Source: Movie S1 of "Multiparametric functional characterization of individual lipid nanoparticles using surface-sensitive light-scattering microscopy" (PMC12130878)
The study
The authors use waveguide microscopy, in which evanescent light illuminates only a thin layer above a chip, to measure single mRNA-carrying lipid nanoparticles (LNPs) in a microfluidic channel. There are no cells. The chip is covered by a supported lipid bilayer with biotinylated lipids and streptavidin; the LNPs carry a small amount of biotinylated lipid.

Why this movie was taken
It documents the LNP injection step (20 pM in the methods) that precedes the measurements. It is a single greyscale panel of label-free scattering at 488 nm; brightness is scattered light, not fluorescence. Silica reference particles (75 nm radius) are also used; the text is inconsistent on whether they are added before or after the LNPs, so some spots may not be LNPs. Which LNP formulation is shown is not stated. The caption gives 0.5 frames per second (about 2 s per frame), played 50x faster, and a field of view of about 100 µm (dimension not specified). No clock or scale bar is visible in the supplied frames.

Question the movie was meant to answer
What happens to the number, brightness and position of scattering spots at the surface during the injection, and how does this develop over time?

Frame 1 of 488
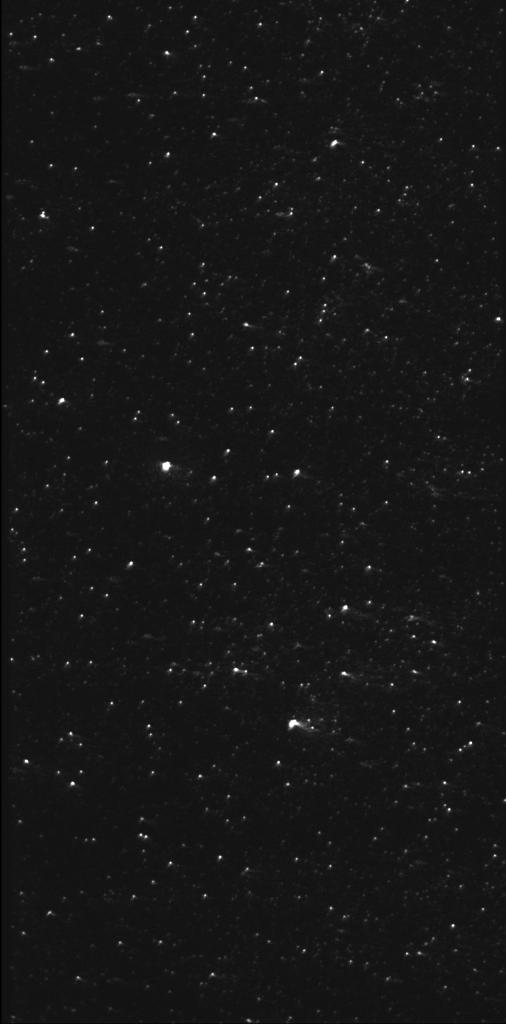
The system is a synthetic stand-in for a cell membrane: a supported lipid bilayer whose biotinylated lipids hold streptavidin, ready to capture mRNA-carrying LNPs through the few biotinylated lipids in their shells. LNPs generally pack mRNA with ionizable lipid, cholesterol and phospholipid beneath a PEG-lipid coat. Flow and diffusion bring them to the membrane, where biotin–streptavidin bonds hold them almost irreversibly on this timescale, although a tethered particle may still drift if its anchoring lipids stay fluid. Because the evanescent light reaches only a thin layer above the chip, a particle scatters once it is at the surface, and for particles this small its brightness climbs steeply with size and refractive-index contrast. The injection therefore probes how quickly LNPs accumulate, how varied they are and whether they stay where they land.

The membrane is not empty at the start: hundreds of compact scatterers are spread across it without obvious order, most dim and a few far brighter. That range fits a mixed population, perhaps LNPs already captured, silica references, unfused vesicles or bilayer defects, with aggregates probably the brightest. Faint streaks could be particles moving during the exposure or stray scatter. One frame cannot separate bound from passing particles, so this is the baseline for counting arrivals.

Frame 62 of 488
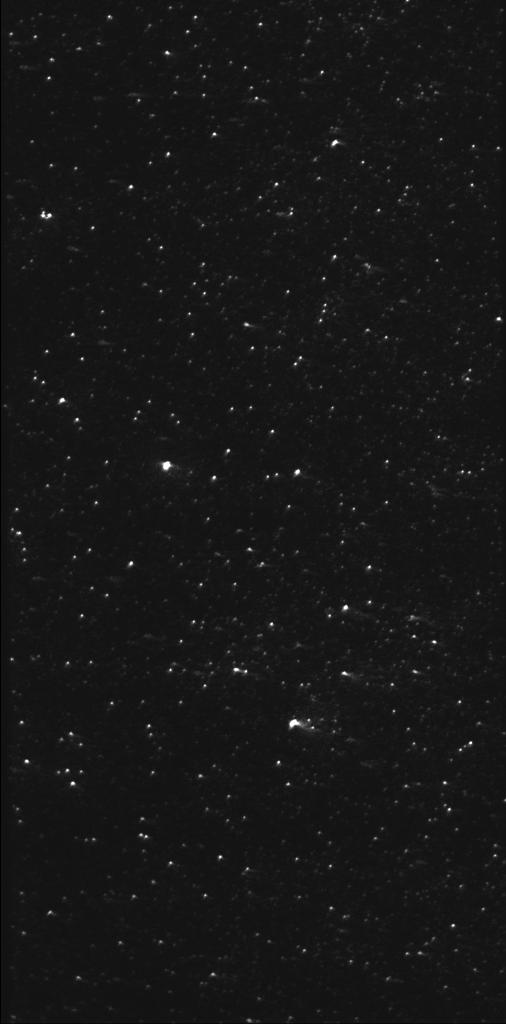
LNPs have probably just begun to reach the membrane, after a lag while the injected suspension displaces buffer in the channel. For roughly the first 95 s the surface population barely changes, apart from one faint newcomer at about 60 s. At about 100 s several lasting newcomers bind almost together, one of them beside an existing bright scatterer to make a close pair, and by about 120 s roughly a dozen have joined. They stay close to where they appear, as expected of biotin–streptavidin capture, though one frame is too little to judge the latest. Several are brighter than most of the original spots, which fits larger LNPs, small aggregates or silica references. Nearly all arrivals so far lie toward one side of the field and none in the far third, perhaps because the suspension reaches that side first, but they are too few to be sure.

The original spots hold their positions, so most are probably fixed background scatterers rather than LNPs arriving during this injection. The streaks also persist unchanged, so they are stray scatter rather than moving particles, as the first note allowed.

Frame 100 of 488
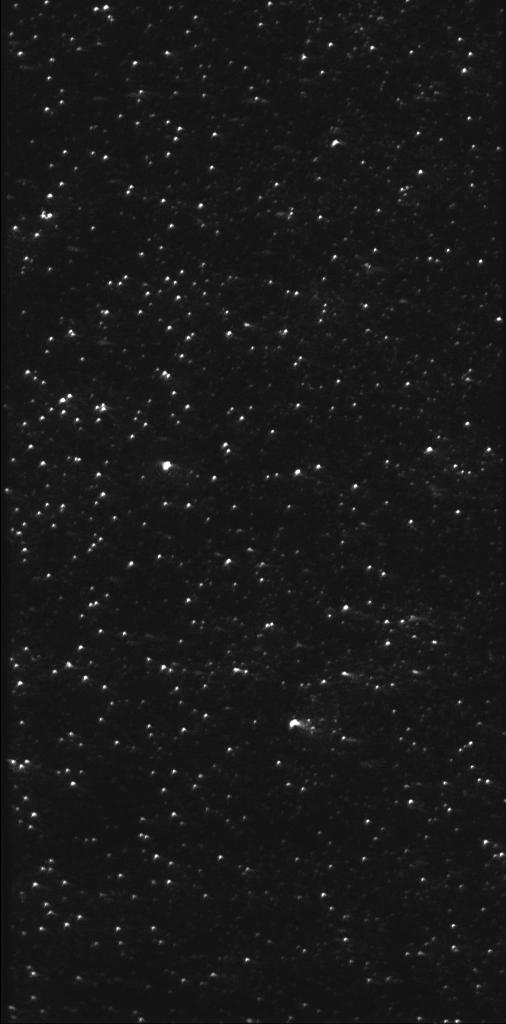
LNP capture is now in full swing: over about 75 s the membrane gains about 240 lasting newcomers, almost certainly delivered by the injected suspension. Arrivals quicken from about 135 s and run at roughly four per second from about 160 s, with no plateau yet, so free biotin-binding sites are probably still plentiful and particle supply likely sets the pace. The newcomers show no clear departures and stay close to where they land. Some shift slightly in the first tens of seconds before holding still, as a particle might while it adds further biotin–streptavidin links. Many look equally bright, but about half reach the display ceiling, so that likeness does not prove a single particle population, and silica references cannot be excluded.

Close groups can form stepwise: near the denser side, one particle gains a second and then a third neighbour, so this group did not land as one aggregate. Chance or a streptavidin-rich patch could explain it. The side that filled first receives most of the early arrivals, but in the last 30 s the bias has largely gone. A supply that reaches the far side tens of seconds later explains that better than uneven receptor density, which should have kept the bias.

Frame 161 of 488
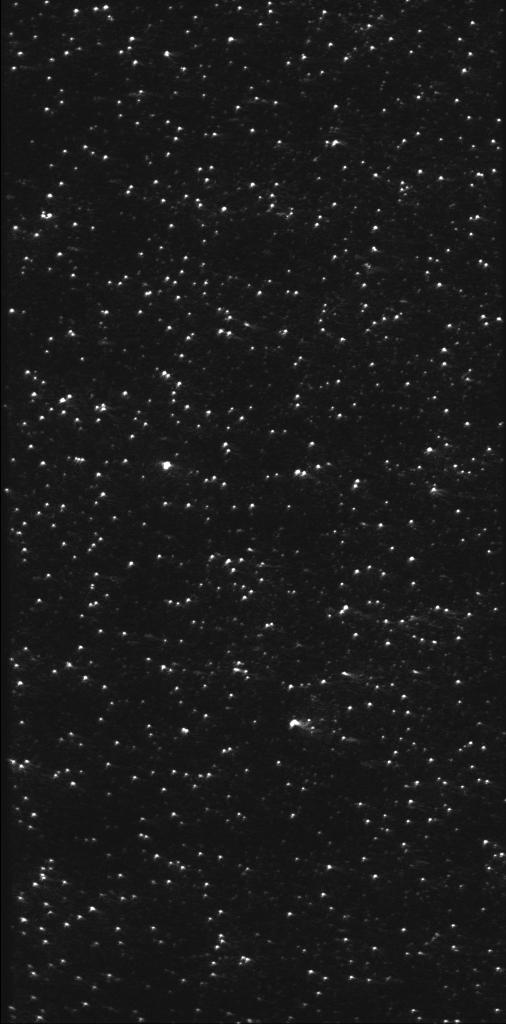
LNPs keep binding over these roughly 120 s, and capture now fills in the side of the membrane that had lagged. The membrane gains about 250 more, some 170 in the first minute and 75 in the second. The far side now receives more than twice as many as the side that filled first, including several that build up a loose cluster one at a time. The field ends almost evenly populated. The first side slows before the far side does, so the wave of capture has moved across the field with a delay of roughly 20–40 s. A late or slow shift in particle delivery fits this, while uneven receptor density should have left a lasting bias.

The slowdown reaches the whole field by the end. Wide membrane gaps remain between particles, so crowding is unlikely to explain it. A thinning supply is more plausible, though used-up streptavidin sites cannot be excluded.

Particles caught earlier stay fixed and keep their brightness, with no wave of detachment. A few newcomers creep by a few tenths of a micrometre before they lock in place. Firm tethering without obvious collapse into the bilayer fits, though scattering cannot show whether the LNPs remain fully intact.

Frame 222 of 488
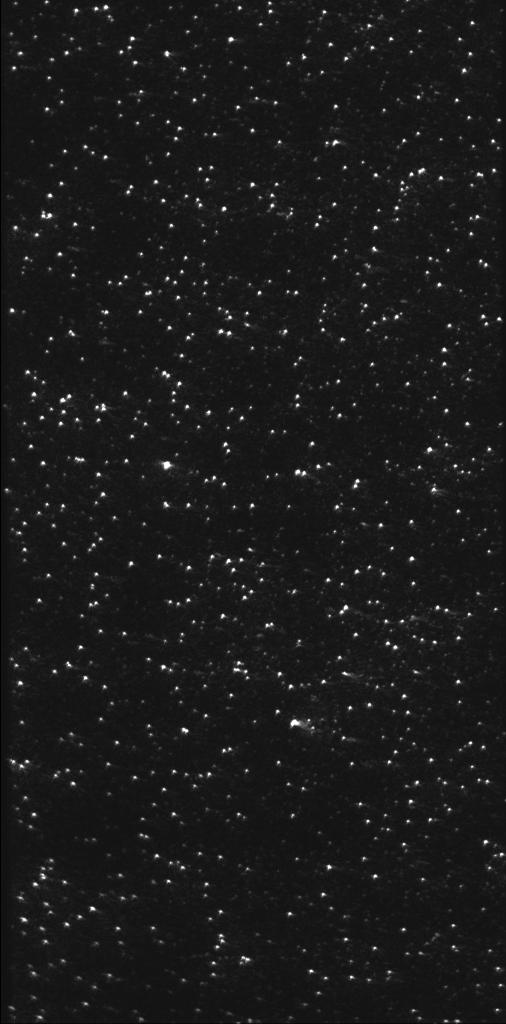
LNP capture is tapering off. Over these roughly 120 s the membrane gains only scattered newcomers, most of them in the first 60–80 s, and the population then looks nearly unchanged. A few arrivals settle beside established particles, including a bright pair that joins a loose group of dimmer scatterers, but large gaps remain, so physical crowding still cannot explain the slowdown. It now affects the whole field, which makes a declining supply of LNPs from the channel the likeliest cause, although exhaustion of accessible streptavidin sites would look the same.

Bound particles stay where they landed, with no clear departures. A plateau set by balanced binding and release should show turnover, so near-irreversible biotin–streptavidin tethering fits better. Many particles toward one end of the field scatter more weakly; because neighbours dim together without moving, a focus or illumination change is likelier than LNP collapse or detachment.

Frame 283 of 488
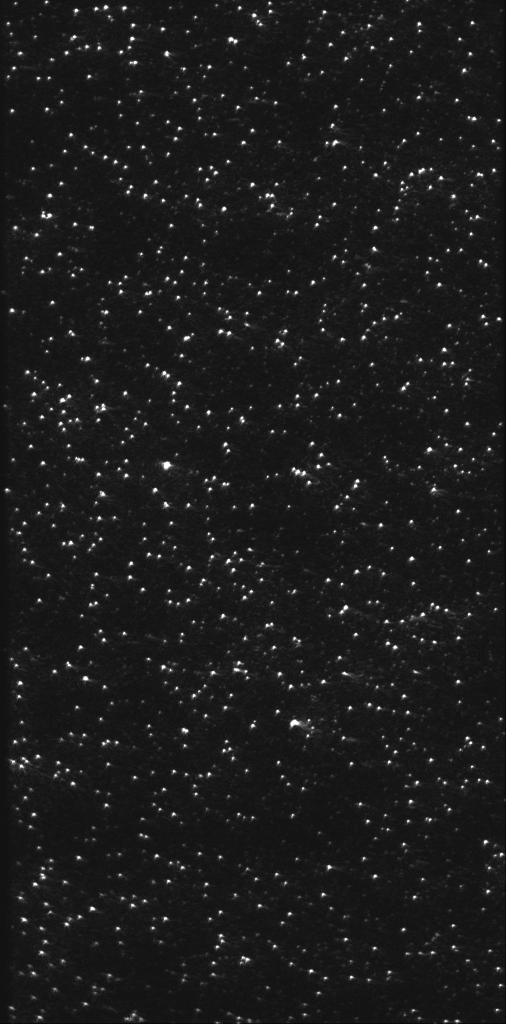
LNP capture has resumed, so the earlier slowdown was a pause rather than a final plateau. The first 20 s or so bring only a few newcomers. Then capture rises within about 20 s to more than two particles per second, and about 190 land across the field in all, filling gaps and settling beside established neighbours, including one that turns a close pair into a row of three. Arrivals have begun to slow in the last 20 s but have not stopped, with about 25 more binding. This corrects my last note: streptavidin sites cannot have been exhausted. The abrupt return, with the side that filled first again ahead, looks like a second wave of suspension sweeping the field. Restarted flow or a second injection is a guess, because neither is visible.

Particles show no clear departures, so the total keeps building up as expected for near-irreversible tethering. One faint particle is a telling exception to the general immobility: it creeps a micrometre or two over about 90 s and then all but stops, as if held by few links that later became more. Most newcomers scatter as brightly as earlier arrivals, so the same particle population is probably still arriving. As coverage rises, chance neighbours become commoner and need no attraction between LNPs.

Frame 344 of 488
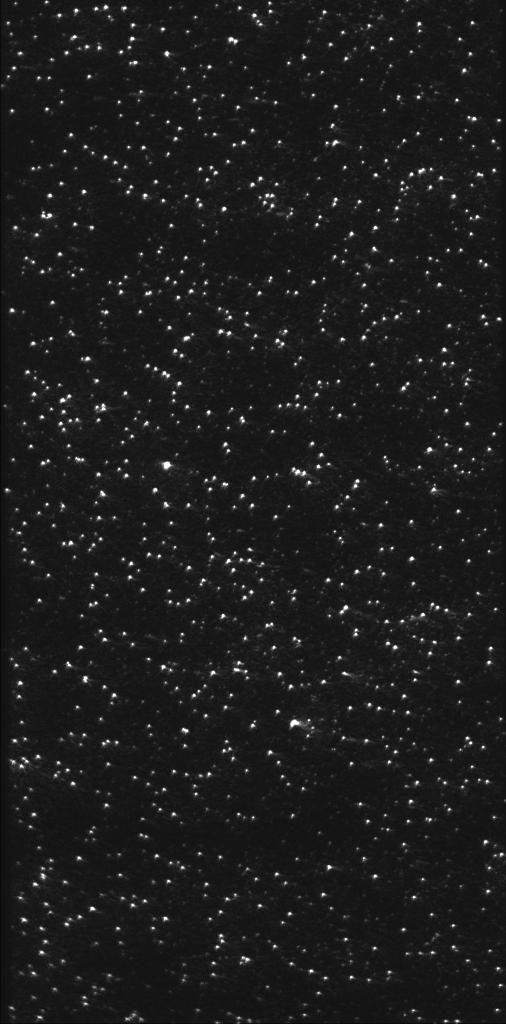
LNP capture dies away as the second wave fades, rather than returning in a new burst. About 50 newcomers land in the first 60 s, at a falling rate, and only about seven in the last 60 s. Among the early ones, a compact group gains a member, a close pair grows into a short chain and a sparse line of particles fills in to make a row.

The earlier recovery shows that a quiet spell need not mean the streptavidin sites are used up, and large gaps still separate most particles. Each wave has now risen fast and decayed over a minute or two. A limited dose of suspension that runs down or washes past would give that shape, although gradual loss of accessible streptavidin could add to this second decay.

The quiet period also tests retention: with few arrivals to mask losses, the bound population holds its number, position and brightness. That strengthens the case for near-irreversible tethering to anchors with little lateral mobility, and argues against rapid LNP collapse or fusion into the bilayer.

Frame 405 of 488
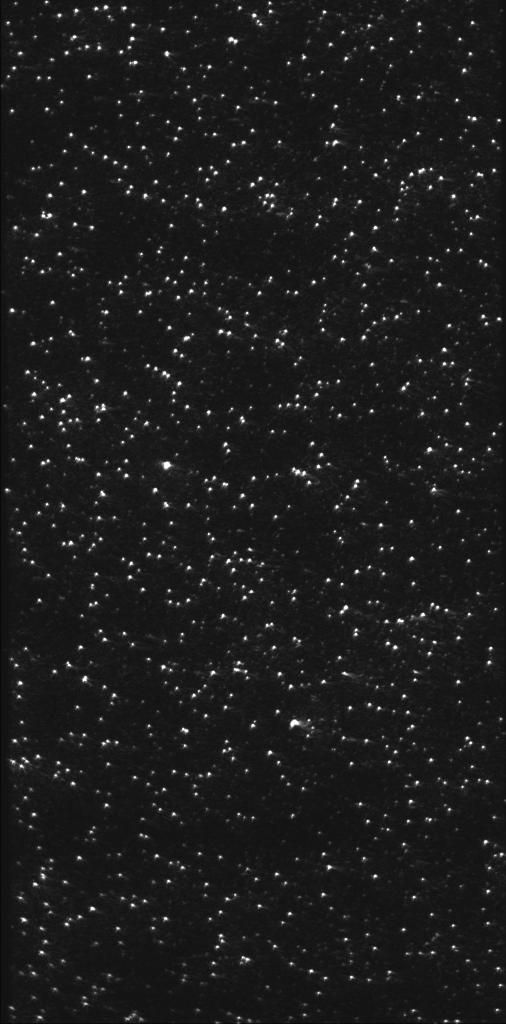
LNP capture has almost stopped, but a trickle continues. Over these roughly 120 s about seven particles bind and stay. Most land in the first 40 s, some of them beside established particles, and one bright newcomer lands alone at about 770 s. That last particle creeps a few tenths of a micrometre over some 20 s and then locks in place, as if it first hung on few biotin–streptavidin links and then gained more. The trickle has lasted about 3 min, longer than the earlier pause, so an ended or depleted supply looks likelier than another brief fluctuation. Buffer may have replaced the suspension, but the flow is not visible. The late arrivals and wide gaps argue against a full membrane, without excluding scarce streptavidin sites.

The bound population shows no clear departures among more than 750 captured particles, so typical tether lifetimes are probably many hours. In fluid bilayers a particle on a single linker diffuses at about 1 µm² per second [PMC5036154] and would travel many micrometres in this time, yet these particles stay put to within hundredths of a micrometre. Several links per LNP, or an immobile bilayer, could pin them. The slow settling of the newcomer favours links that build up.

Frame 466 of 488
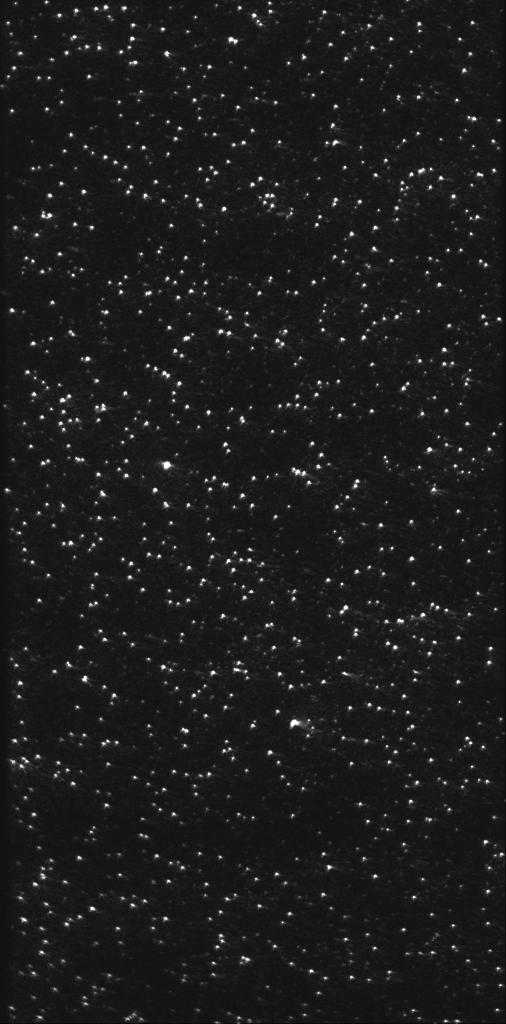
LNP capture has effectively stopped, and the membrane now holds a stable population. Over these roughly 120 s one faint particle appears at the very start and remains, and nothing else clearly arrives or leaves. Even the loose rows and close groups built earlier keep their members and spacing. The last bright arrival is now about 160 s past, after some 2 min of mere trickle. Together this is well beyond the earlier pause, so an ended injection or depleted suspension is more likely, although scarce accessible streptavidin sites would look the same, and large gaps still argue against crowding.

With almost no newcomers to hide losses, the steady population again supports near-irreversible tethering. Particle brightness changes by only a few percent for most, more in the faintest, with no stepwise or widespread loss of scattering that would suggest collapse or fusion into the bilayer. The brightest particles reach the display ceiling, so a small loss in them, or slow cargo leakage, could still go unnoticed. Such a fixed array probably suits the measurements that follow, because each particle can be revisited as the surrounding liquid changes.

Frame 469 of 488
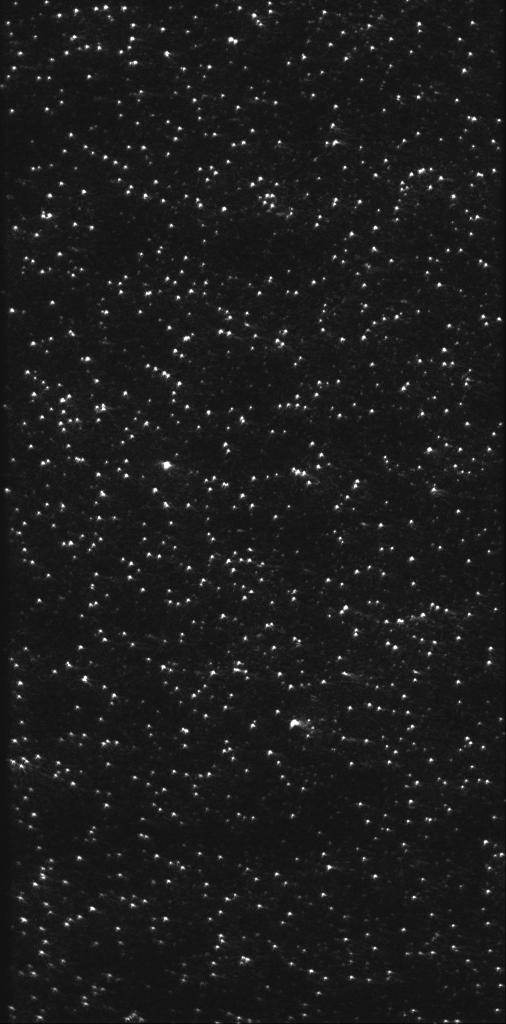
The tethered population does not visibly change over these roughly 6 s: no particle clearly binds, leaves or shifts, and the close groups and short rows keep their members. So short an interval adds little to the capture kinetics, but it does test for fast motion. A single lipid anchor in a typical fluid bilayer would wander several micrometres in this time, so particles that hold still from one frame to the next are probably pinned by several biotin–streptavidin links or by an immobile patch of membrane.

No particle is seen touching down briefly and leaving either, which fits a suspension that is now depleted or washed out. That evidence is weak, because an unbound LNP would diffuse through the thin evanescent layer in milliseconds and leave little scatter in frames taken about 2 s apart.

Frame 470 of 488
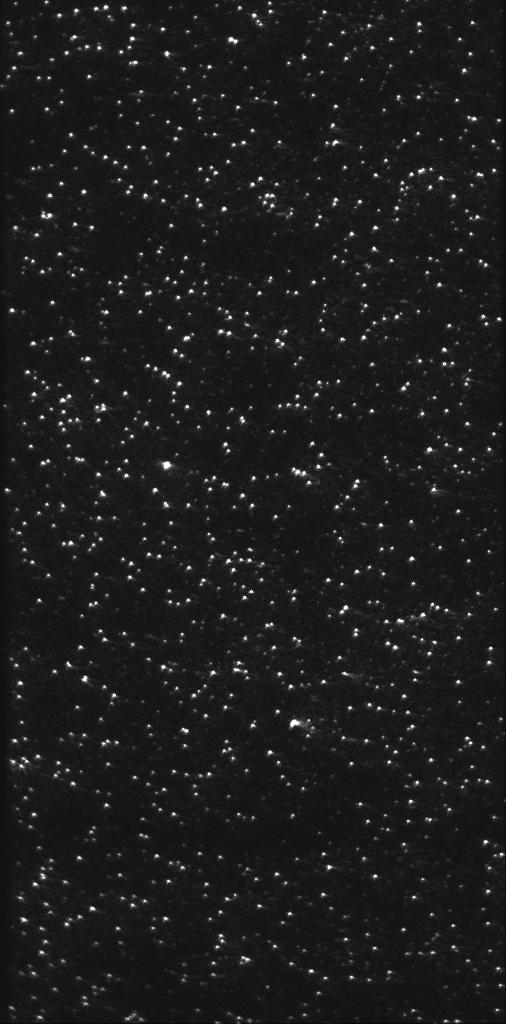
The tethered population does not visibly change in this single step of about 2 s: the bound particles, including the close groups and short rows, keep their places and brightness, and no arrival or departure stands out beyond slight flicker among the faintest scatterers. The step is too short to say anything new about binding or release rates. It only extends the lull, and remains consistent with near-irreversible biotin–streptavidin tethering to anchors that barely move, and with a suspension that is probably depleted or washed out.

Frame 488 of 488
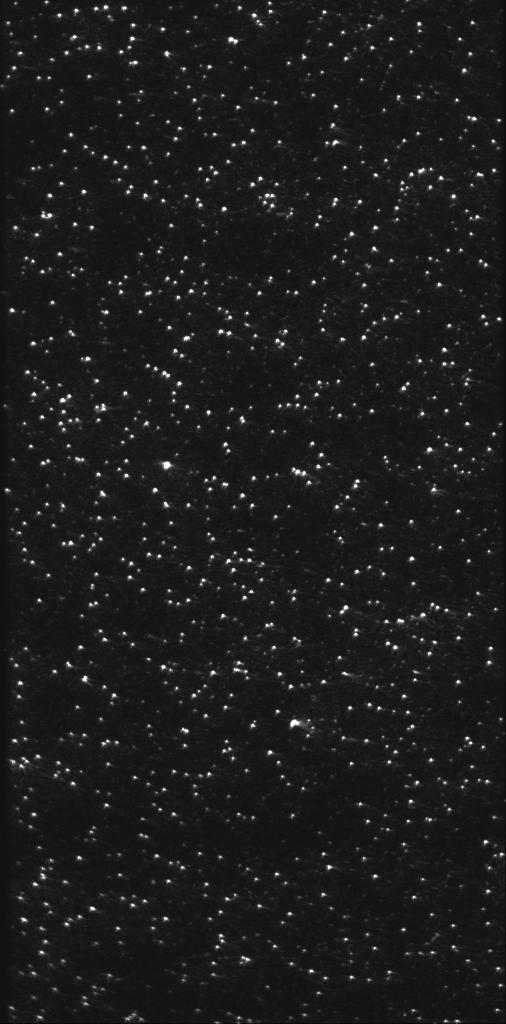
The tethered population ends the movie unchanged: over these last 36 s or so no lasting arrival, departure or displacement stands out, and even the densest groups keep their members. Nothing bright has landed for more than 3 min, so the injection has probably ended or its suspension is depleted, although scarce accessible streptavidin sites remain possible.

Over the whole movie, the membrane gained about 775 particles after a lag of about 95 s. Roughly two thirds came in a first wave that peaked near 160–200 s, and nearly all the rest in a second that peaked near 480–540 s, with a near-complete pause between them. The population then levelled off with wide gaps left. The count therefore rose by one-by-one capture with almost no visible loss, as near-irreversible biotin–streptavidin tethering predicts; balanced binding and release would show turnover. Newcomers often shifted slightly before locking in place, which suggests that links accumulate after first contact. Stable positions and scattering give later measurements a fixed set of individual particles, though scattering alone cannot tell LNPs from silica references or confirm that their mRNA is still inside.

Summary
A supported lipid bilayer carrying streptavidin captures mRNA-loaded LNPs from flowing liquid through the few biotinylated lipids in their shells. Evanescent light reveals particles, without labels, once they reach the surface.

Hundreds of mostly dim scatterers were already present at the start. After a lag of about 95 s, capture came in two waves. The first rose from about 120 s, peaked near four arrivals per second at 160–200 s, crossed the field from one side to the other with a delay of tens of seconds, and was almost over by 360 s, after about 520 particles. Following a near-complete pause, a second wave began at about 460 s, peaked at more than two per second, and faded by about 620 s, adding about 250. A trickle ended with a last bright arrival at about 770 s and one faint one at about 810 s. The population then stayed unchanged to the end, at about 16 min.

Particles landed one by one and showed no clear departures. Near-irreversible tethering fits this, with the injection probably ended or its suspension depleted. Scarce streptavidin sites could help produce the final plateau, although physical crowding is unlikely because wide gaps remained.

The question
The movie answers this partly. The number of scattering spots rises strongly: about a dozen lasting arrivals by frame 62, 250 by frame 100, 500 by 161, almost none from 200 to 232, 710 by 283, 770 by 344 and 775 at the end. Particles hold their positions once settled, to within a few hundredths of a micrometre over minutes, but about a fifth of newcomers shift measurably in their first tens of seconds. Brightness of captured particles stays nearly steady, apart from a temporary dimming of about a tenth toward the ends of the field around frame 222 that is probably optical. About half the newcomers reach the display ceiling, so their apparent similarity is partly a limit of the movie. The rise reflects new particles rather than existing ones brightening.

The movie alone cannot identify which spots are LNPs or silica references, show whether mRNA remains inside, or explain why capture paused and stopped. The companion pH-exchange movie S3, captioned as high-DSPC LNPs, shows the same field with nearly all these captured particles still in place, so the injected sample was probably that formulation. Counts come from step detection, and faint or overlapping arrivals could be missed.

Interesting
First, capture comes in two separate waves, each with a fast rise and slower decay, and both reach one side of the field first. I am confident of the pattern. Two deliveries of suspension, or flow that stopped and restarted, are my guess for the cause. Recorded pump flow or a tracer dye in the same channel would test it.

Second, newly landed particles sit a median of a few hundredths of a micrometre from their final position, a few start several tenths away, and they settle over about 20–60 s; established ones do not move. One faint particle crept a micrometre or two before all but stopping. A particle on a single linker diffuses at about 1 µm² per second in a fluid bilayer [PMC5036154], and friction adds with each tether [PMC8517973], while a comparable LNP design carried about 70 biotin-lipids each [PMC11363135]. Progressive gain of biotin–streptavidin links therefore fits, but creeping into a less fluid patch of membrane would look similar. A titration of biotin content and photobleaching recovery of labelled bilayer lipids would separate these.

Third, several close groups grew one member at a time, including a pair that became a row of three. Across the field, however, newcomers land near earlier ones about as often as random placement predicts at the distances that can be resolved. Chance is enough to explain the groups, and neither attraction between LNPs nor streptavidin-rich patches is needed. Closer contacts would need finer resolution to test.

